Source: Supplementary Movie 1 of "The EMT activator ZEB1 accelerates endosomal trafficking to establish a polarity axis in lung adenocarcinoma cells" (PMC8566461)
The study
The authors ask whether ZEB1, a transcription factor that activates epithelial-to-mesenchymal transition, affects the movement of vesicles inside lung adenocarcinoma cells, and whether this bears on cell polarity and motility. They compare cultured mouse and human lines at different positions between epithelial and mesenchymal states, and raise or lower ZEB1 in them.

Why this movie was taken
To follow early endosomes live in 393P, an epithelial mouse lung adenocarcinoma line. Left panel (printed "393__vector"): 393P cells with empty vector, the control. Right panel ("393P_ZEB1"): 393P cells made to express ZEB1. Both stably express Rab5-mCherry, a fluorescent marker of early endosomes, shown here in inverted grey, so dark means more signal. Spinning disk confocal, one image per second for 10 min; the printed clock runs from 00:00:00 to 00:09:58, and the movie plays at 60 frames per second. Scale bar 10 µm. The black arrows in the right panel were added by the authors.

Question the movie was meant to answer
How do Rab5-marked endosomes look and move over time in cells with and without added ZEB1, and do the two differ?

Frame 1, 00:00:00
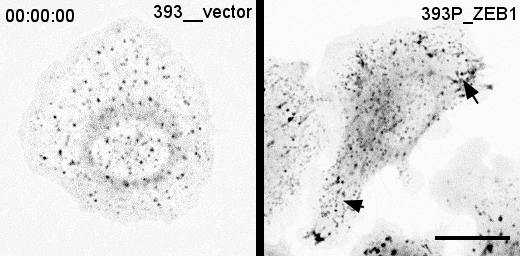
Early endosomes are the first sorting stations for material a cell takes in. Active, GTP-bound Rab5 on their membrane recruits tethering and fusion factors, so incoming vesicles merge before cargo, such as integrins and growth factor receptors, is recycled or degraded. In other cells, dynein generally carries them along microtubules toward the cell centre, kinesins carry them outward, and actin can hold or push them locally. The experiment asks whether ZEB1, besides changing cell identity, alters this traffic.

The control cell is broad and roughly round with no obvious front or rear, and its Rab5-mCherry endosomes are mostly small, separate puncta spread in all directions. They also appear across the pale oval that is probably the nucleus, so those likely lie above or below it; diffuse Rab5 signal rings this region. The ZEB1 cell is elongated, and many small endosomes fill its body, but larger or clustered Rab5 structures gather near its periphery, notably at the arrowed broad end and at the tip of the narrow opposite process. This could reflect outward transport, peripheral retention or more uptake there; one frame cannot separate these. It also shows only one control cell, without the neighbours that surround the ZEB1 cell.

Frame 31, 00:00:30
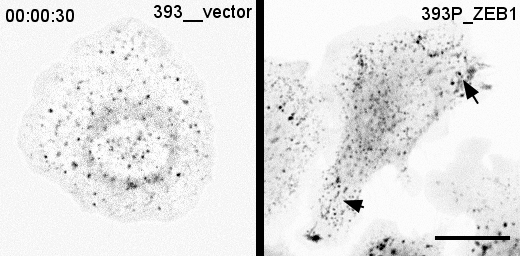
Both cells keep moving early endosomes while preserving their overall distribution, and the ZEB1 cell also draws Rab5 membrane into a tubule. From about 00:00:16, a thin, curved Rab5 line roughly 3 µm long joins a dense spot near the nucleus to the row of endosomes behind the broad edge. It swings sideways over the next seconds but stays attached to the spot until about 00:00:29, which fits a flexible endosomal tubule, probably pulled by a motor; a membrane fold is less likely to swing from one point. In other cells, tubules carry recycling cargo away, and their fission lets the remaining endosome mature (PMC3091875), but no fission is visible here.

The crowd at the broad end loosens into fewer distinct endosomes, while the narrow-tip mass flattens along the edge. Its persistence favours local retention or balanced arrival and departure.

In the control cell, many small endosomes change position with no net drift toward nucleus or edge, while a few stay nearly in place, including the cluster along the lower nuclear rim. This fits short runs alternating with pauses, as for Rab5 endosomes in HeLa cells (PMC3167862), though jitter contributes. Neither cell visibly migrates; some signal fading makes endosome counts unreliable.

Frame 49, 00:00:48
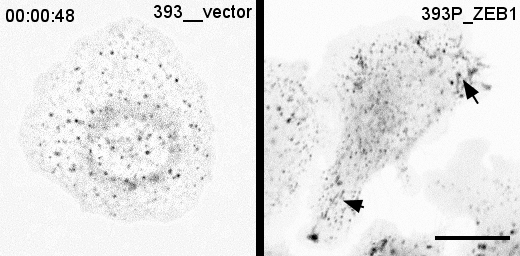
Both cells keep the endosome layouts they had, while the ZEB1 cell keeps forming linear Rab5 structures. At the broad end, a line again joins the dense spot near the nucleus to the peripheral row of endosomes at about 00:00:37 to 00:00:45, so the tubule seen earlier was rebuilt or had only left focus. Along the narrow process, short lines parallel to its long axis appear between the arrow and the tip by 00:00:48, suggesting tubules or endosomes lined up on a shared track. At the tip, the Rab5 mass draws in from a band along the edge to a compact spot by about 00:00:39 and stays compact. Its earlier flattening was therefore temporary, and endosomes are probably being regrouped at a retention site, perhaps by actin or by tethering and fusion, which this resolution cannot distinguish.

By 00:00:48, endosomes across the ZEB1 cell body fade and look stretched in one common direction, so a focus change is more likely than Rab5 leaving membranes, and the shortest streaks are weak evidence for tubules.

In the control cell, scattered endosomes still exchange positions with no favoured direction, while the cluster along the lower nuclear rim remains, consistent with local anchoring.

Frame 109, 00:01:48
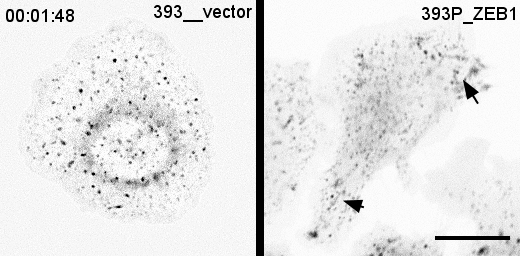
Early endosomes in the control cell combine holding in place with local shape changes. Two larger Rab5 endosomes above the nucleus stay almost fixed from about 00:00:58 to 00:01:48 while smaller ones rearrange around them, so some are probably tethered, perhaps to actin or a paused motor, rather than simply drifting. By 00:01:48, a Rab5 structure near the lower cell edge is drawn out parallel to that edge, which could be a tubule, adjoining endosomes or motion during exposure. Puncta along the nuclear rim stand out more, but a focus change may explain this, so it is not evidence of inward transport.

In the ZEB1 cell, one endosome moves outward. It stands nearly still beside the narrow tip from about 00:01:17 to 00:01:40, then steps roughly 1.2 µm toward the end of the process by 00:01:44. A short motor-driven run would explain this pause and step, though one endosome does not show a net flow. The tip mass sends a thin arm along the edge from about 00:01:05 to 00:01:40, then draws in again, so the earlier compaction was part of a fluctuation, not a settled state. Cell-body endosomes sharpen and then fade together with the neighbour's, supporting focus drift over Rab5 loss.

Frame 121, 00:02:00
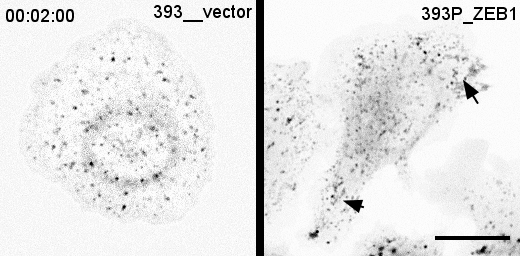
Endosomes in the control cell are changing shape and probably merging, as expected where active Rab5 recruits fusion machinery. At the lower left of the nuclear rim, two neighbouring Rab5 puncta close on each other from about 00:01:52 and become one darker spot by 00:01:58, which persists at 00:02:00. This fits docking or fusion, though two overlapping endosomes would look the same. The drawn-out structure near the lower cell edge keeps its length for several seconds, then shortens to a compact spot by 00:01:56. Motion during exposure is therefore unlikely; a retracting tubule or a gathering row of endosomes fits better. The large endosome above the nucleus still holds its place.

The ZEB1 cell keeps Rab5 at both ends, with a compact tip mass and no visible net transfer between them. Its puncta sharpen together with the neighbours' while the whole control cell fades, so focus, not Rab5 recruitment or loss, probably explains both changes.

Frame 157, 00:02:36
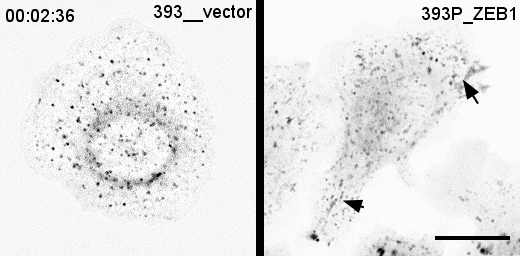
Early endosomes in the control cell line up and disperse again while one nuclear-rim group stays put. On the side of the cell facing away from that group, Rab5 forms a beaded row at about 00:02:09 to 00:02:15, but it has broken into separate puncta by 00:02:19. Endosomes briefly sharing a track, or a tubule breaking up, would both fit. The cluster at the lower right of the rim persists throughout, strengthening the case for anchoring. The abrupt return of puncta at 00:02:30 is cell-wide, so focus probably explains it. The suspected merger at the lower left rim is now less convincing: from about 00:02:04 a smaller punctum moves off from the dark spot by roughly 1 µm, so two endosomes may only have touched or overlapped.

The ZEB1 cell keeps its tip mass, with a thin Rab5 streak along the narrow process by 00:02:30. That orientation suggests endosomes or tubules aligned with the cytoskeleton, although a membrane fold is possible. Around the narrow end, the thin, faint sheet of cytoplasm is shrinking while the Rab5 mass stays, so retention there does not need a spreading edge. At the broad end, signal in the pointed protrusions looks diffuse, so some may be cytosolic Rab5 or folded membrane.

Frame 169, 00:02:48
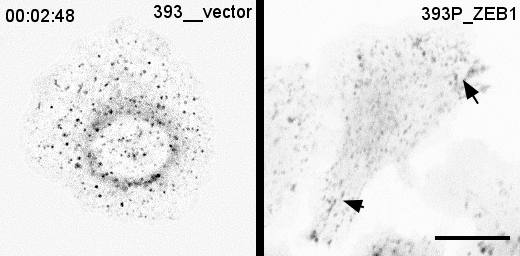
Early endosomes in the control cell are partly held in place while some are drawn into tubules. Near the cell edge on the upper left, two short Rab5 rods are already present at about 00:02:38 and persist, and from 00:02:46 one lengthens and bends, remaining curved at 00:02:48. Tubules being pulled from endosomes by motors would fit, but so would small endosomes lining up. The rest of the cell shows no common stretch, so these shapes are not a focus effect, and tubule formation does not require added ZEB1. The cluster at the lower right of the nuclear rim again stays put, and puncta over the nucleus show no collective inward or outward movement.

In the ZEB1 cell, the streak along the narrow process keeps its place and orientation for most of the interval, which supports cytoskeletal alignment, probably with microtubules, though a membrane fold remains possible. Smaller puncta by 00:02:48 are blurred and stretched in one shared direction across the cell body, so their alignment is weak evidence. Rab5 stays at the tip, so local retention continues. Its weakening there and through the body coincides with blurring in the neighbours, so focus drift is more likely than Rab5 release or endosome dispersal.

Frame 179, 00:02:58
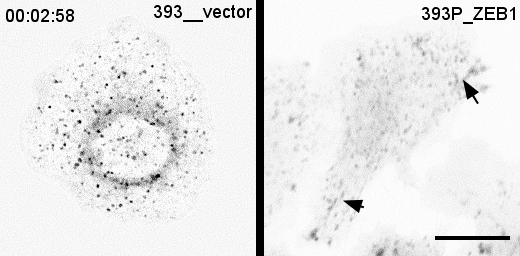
Early endosomes in the control cell briefly extend and then round up again near the upper-left edge. The drawn-out Rab5 structure there is longest, about 2 µm, and clearly curved at about 00:02:50, shortens over the next few seconds, and is mostly replaced by compact puncta by 00:02:58. A bent shape is hard to explain by motion during exposure, so tubules following curved microtubules, or endosomes lined up on them, are more likely. Whether the tubules retracted, broke into carriers or left focus cannot be told. Several puncta also stay loosely grouped beside the left nuclear rim without visibly merging, while the lower-right rim cluster keeps its place, adding to the case for local tethering.

The ZEB1 cell keeps its Rab5 mass at the narrow tip and the longer streak along the process. The many shorter streaks cannot be counted as tubules, because endosomes throughout the cell body are stretched in one shared direction and those in the neighbour are stretched too, as expected when the cells leave focus. Their fading together is likewise not evidence of Rab5 release. Neither end visibly advances or retracts.

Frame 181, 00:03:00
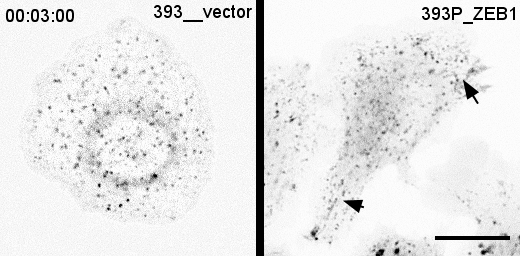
Neither cell visibly reorganises its early endosomes in these two seconds; the layouts hold. The control cell's puncta and perinuclear Rab5 signal fade together while the ZEB1 cell and its neighbours sharpen abruptly, which points to focus rather than Rab5 cycling on or off membranes. The control's lower-right rim endosome stays dark and in place, consistent with anchoring. A short, drawn-out Rab5 structure stands out above and to the left of the nucleus at 00:03:00, perhaps a tubule or a moving endosome, but a single frame cannot decide.

The sharper view of the ZEB1 cell confirms a compact Rab5 mass at the narrow tip and many separate small endosomes through the body and broad end, so its earlier fading was not endosome loss. Short streaks give way to round puncta, in the neighbour too, as focus returns. The longer line along the narrow process survives the refocusing, however, so it is a real linear structure: endosomes or tubules on a track, or a membrane fold.

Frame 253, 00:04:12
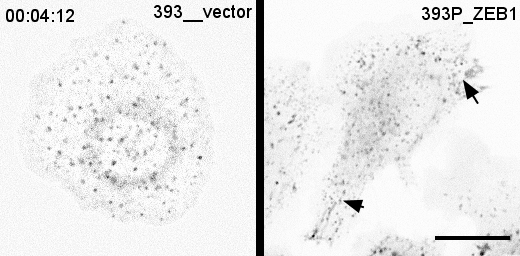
Early endosomes in the ZEB1 cell line up along the narrow process while the tip mass divides into distinct bodies. By 00:04:00, and more clearly at 00:04:12, Rab5 forms two roughly parallel, partly beaded lines that run about 5 µm from the arrowed region to the tip. Endosomes or tubules lying along microtubules would explain this; membrane folds would too. At the tip, a smaller dark body beside the main mass moves to about 1 µm from its centre around 00:03:48 and joins it again. From 00:03:52 the two lie end to end, drawn out along the long axis of the process, so the tip pool is several endosomes or clusters shifting against one another, not one spreading patch. At the broad end, one pointed protrusion becomes blunter and denser, probably by folding or pulling back locally, while the cell body does not visibly move.

The control cell continues to form tubules: a straight Rab5 line of about 1.5 µm persists near its upper-left edge around 00:03:09 to 00:03:29. The lower-right rim cluster holds its place through 00:04:00 and then fades with the whole cell, so its release is not shown. Other puncta keep rearranging without a favoured direction.

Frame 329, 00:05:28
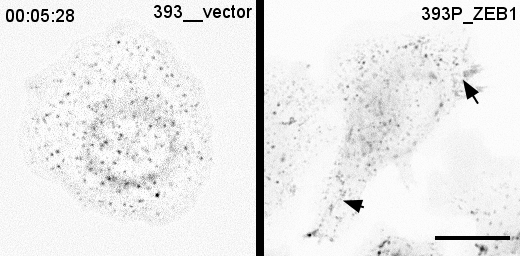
Two early endosomes in the control cell probably fuse, the activity expected where active Rab5 recruits tethering and fusion machinery. Between the nucleus and the lower right edge, a dark Rab5 endosome meets a smaller one that approaches at about 00:05:00 to 00:05:03, and by 00:05:04 only one spot remains. Its total Rab5 signal is then about 1.5 times higher, while other bright endosomes hardly change, and it stays high to 00:05:28. Fusion explains a lasting gain better than a passing overlap, although stable clustering would look the same. Another small neighbour beside the dark endosome stays separate. The upper-left cell margin pushes out by up to about 1 µm between 00:04:12 and 00:05:28, and endosomes are present inside the new protrusion.

In the ZEB1 cell, the tip pool divides: two Rab5 bodies lie side by side at 00:04:16, and one moves to the outermost edge, about 1 µm from the other, by 00:04:28. They remain apart at 00:04:48, and the outer one stays compact and dark to 00:05:28. Lines along the process shift sideways and bend between about 00:04:32 and 00:05:03, which suits flexible tubules or moving tracks better than a fixed fold, then become broken; simultaneous dimming makes real disassembly uncertain.

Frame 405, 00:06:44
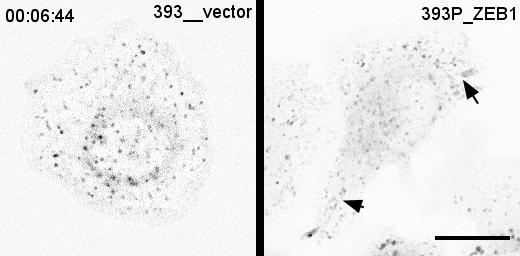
The control cell holds some early endosomes near one place for a minute or more while others leave. A dark Rab5 endosome just inside the left nuclear rim is clear through 00:06:44 but creeps about 1 µm over that minute, with puncta spaced along the rim beside it. Slow creep without a run fits a loose tether or a stalled motor. By contrast, the suspected fusion product toward the lower right edge dims from about 00:05:30 and moves almost 1 µm toward the nuclear rim by 00:05:33. It is no longer distinct by about 00:05:36, although surrounding endosomes look sharper. It probably moved on, came apart or left the focal plane, so lasting fusion is not shown.

The ZEB1 cell keeps its tip accumulation. Around 00:05:41 the tip mass and the lines along the process fade while the nuclear outline and nearby puncta sharpen; by 00:05:53 the tip mass is back. The tip pool therefore probably lies in a different plane, perhaps near the substrate, rather than dispersing and re-forming. A line along the process is visible again from about 00:05:46 and clear by 00:06:19, so its earlier breakup was not lasting disassembly. Peripheral endosomes also persist at the broad end, without visible advance.

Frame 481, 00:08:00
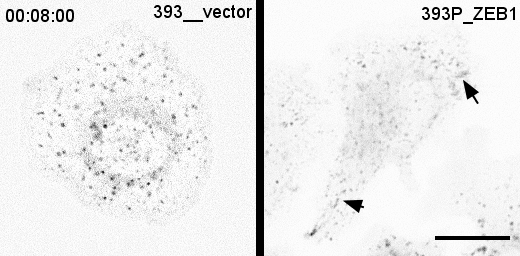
The control cell keeps perinuclear endosomes in place for tens of seconds to minutes, but not all permanently. The dark Rab5 endosome inside the left nuclear rim fades at about 00:06:57, leaving a dense, diffuse patch that is probably unresolved vesicles. Another endosome, roughly 1.5 µm away, was already present before the first one faded and stays compact and nearly still beside the patch through 00:08:00. It is therefore a separate endosome, not the first one re-tethered after a run. The first may have changed plane, or joined the patch. Below the nucleus, several puncta line up radially around 00:06:57 and remain loosely aligned later, perhaps on a shared microtubule. The cell-wide fade at 00:07:22 and recovery by 00:07:47 are probably focal, not Rab5 cycling.

The ZEB1 cell retains Rab5 at its narrow tip, where the mass stays elongated and by 00:08:00 lies along the process. At the broad end, the arrowed protrusion shortens by about 1 µm while nearby endosomes remain, so peripheral endosomes persist during local retraction. The short side process on the cell's concave edge fills out at the same time, so the cell is reshaping its edges without moving as a whole.

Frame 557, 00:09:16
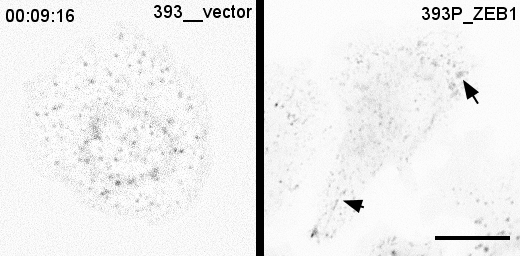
The control cell holds Rab5 along its nuclear rim for over a minute while single endosomes come and go. Three denser regions along the lower rim, including the long-lived lower-right one, keep their places from 00:08:00 to 00:09:16, as does the dense patch on the left. When focus is sharpest, around 00:08:15 to 00:08:29, they look like parts of a continuous diffuse band around the nucleus, so tethered vesicles are possible but unresolved vesicles or cytosolic Rab5 fit too. The compact endosome beside the left patch stays dark until about 00:08:31. A much fainter punctum holds the same position to about 00:09:07, so the endosome may simply have changed plane. Toward the left edge, a thin Rab5 line visible until 00:08:25 could be a tubule or small endosomes sharing a track.

The ZEB1 cell retains Rab5 at both ends. From about 00:08:48, a dark body at the tip lies about 1 µm outside the rest of the mass, then rejoins it by 00:09:08, repeating the separation seen earlier. The pool is thus held at the tip while its parts move, perhaps by a local actin mesh or adhesions. Lines along the process remain, supporting a lasting track or fold. Neither end advances.

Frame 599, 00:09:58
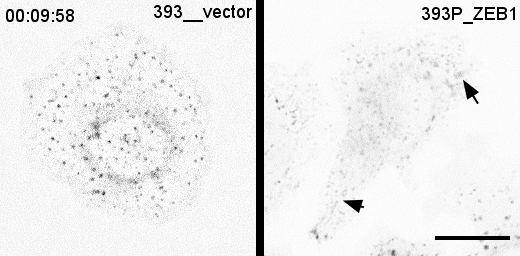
The control cell ends the movie with its early endosomes still spread in all directions, some held and some moving. A dark Rab5 endosome up and to the left of the nucleus stays almost in place from about 00:09:40 to 00:09:58. Beside the left perinuclear patch, endosomes form a short row around 00:09:40 to 00:09:46 that is gone by 00:09:52, perhaps a shared track or a tubule. As focus improves, Rab5 around the lower nuclear rim again forms a nearly continuous band.

In the ZEB1 cell, the tip mass is compact until about 00:09:30. A dark body then moves out of it and is clearly separate, about 1 µm away, at 00:09:43, before drawing back into contact by 00:09:58. This is movement out and back, not release, and fits endosomes held by a loose tether or a confined space. Peripheral endosomes remain at the broad end. Across ten minutes, this cell keeps Rab5 at two opposite ends, whereas the control shows no such polarity. That fits ZEB1 favouring peripheral retention, but the movie does not establish the mechanism or a difference in speed.

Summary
Early endosomes receive internalised cargo, and active Rab5 on their membranes recruits tethering and fusion machinery. In other cells, dynein, kinesins and actin position them. Both cells here kept a stable overall layout while individual endosomes moved, paused or left the focal plane. The control cell kept small endosomes spread in all directions from 00:00:00 to 00:09:58, moving a median of about 0.16 µm in ten seconds. Some crept only about 1 µm in a minute, as at the left nuclear rim up to 00:06:44. One pair probably fused at 00:05:03, with a lasting gain in Rab5 signal until the spot dimmed from 00:05:30; an earlier candidate at 00:01:58 did not hold up. The ZEB1 cell, elongated throughout, kept a Rab5 mass at its narrow tip whose parts separated by about 1 µm at 00:04:28, 00:08:48 and 00:09:43 and, in the last two cases, came back together. Endosomes also persisted near its broad end. A tubule about 3 µm long formed there at 00:00:17, and Rab5 lines appeared along the narrow process, clearest at 00:04:12. Neither cell migrated as a whole, but the ZEB1 cell withdrew thin edges at both ends and the control pushed out one small protrusion. Focus drift and gradual dimming explain many apparent gains and losses.

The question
The movie answers this partly. Endosome distribution differs: the control's are spread without polarity, whereas the ZEB1 cell adds peripheral concentrations at two opposite ends to many small endosomes in its body. Frames at 00:00:00 and 00:02:00 show this best. The authors describe the arrowed structures as tubules, and linear Rab5 structures are visible near both arrows (00:00:17, 00:04:12). However, the control also forms tubules of about 2 µm (00:02:50), so tubules alone do not separate the cells. Movement differs less clearly. In the control, tracked runs went outward as often as inward, and the few ZEB1 runs showed no clear preference; one ZEB1 endosome stepped outward at 00:01:44, but no flow from the body visibly supplied the tip. Fast bursts cannot be followed at one image per second, and the ZEB1 cell fades strongly, so I cannot compare speeds reliably. One featured cell per condition, unequal neighbours, different shapes and focus drift prevent attributing the difference to ZEB1 from this movie alone.

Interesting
First, the narrow-tip pool is several bodies that part and can rejoin without leaving. It may be a retention site, perhaps linked to adhesions or integrin recycling. I am confident it persists, but unsure why. Photobleaching the tip would measure exchange, and labelling paxillin and integrins would test the link.

Second, Rab5 lines recur along the narrow process (00:00:48, 00:02:36, 00:04:12, 00:06:19), survive refocusing at 00:03:00, and bend and shift sideways around 00:04:40. Flexible tubules or endosomes on microtubules explain this better than fixed membrane folds. My confidence is moderate, since their visibility changes with focus. Imaging with microtubule and membrane markers, then adding nocodazole, would separate these.

Third, the thin sheet around the narrow end withdraws by about 00:03:00 and the broad end's protrusions shorten by roughly 1.5 µm, while endosomes stay nearby, so retention may not require an advancing edge. My confidence is moderate, because dimming hides fine edges. Imaging Rab5 with a membrane marker and labelled actin, before and after inhibiting Arp2/3, would test whether endosome position and edge movement are coupled.

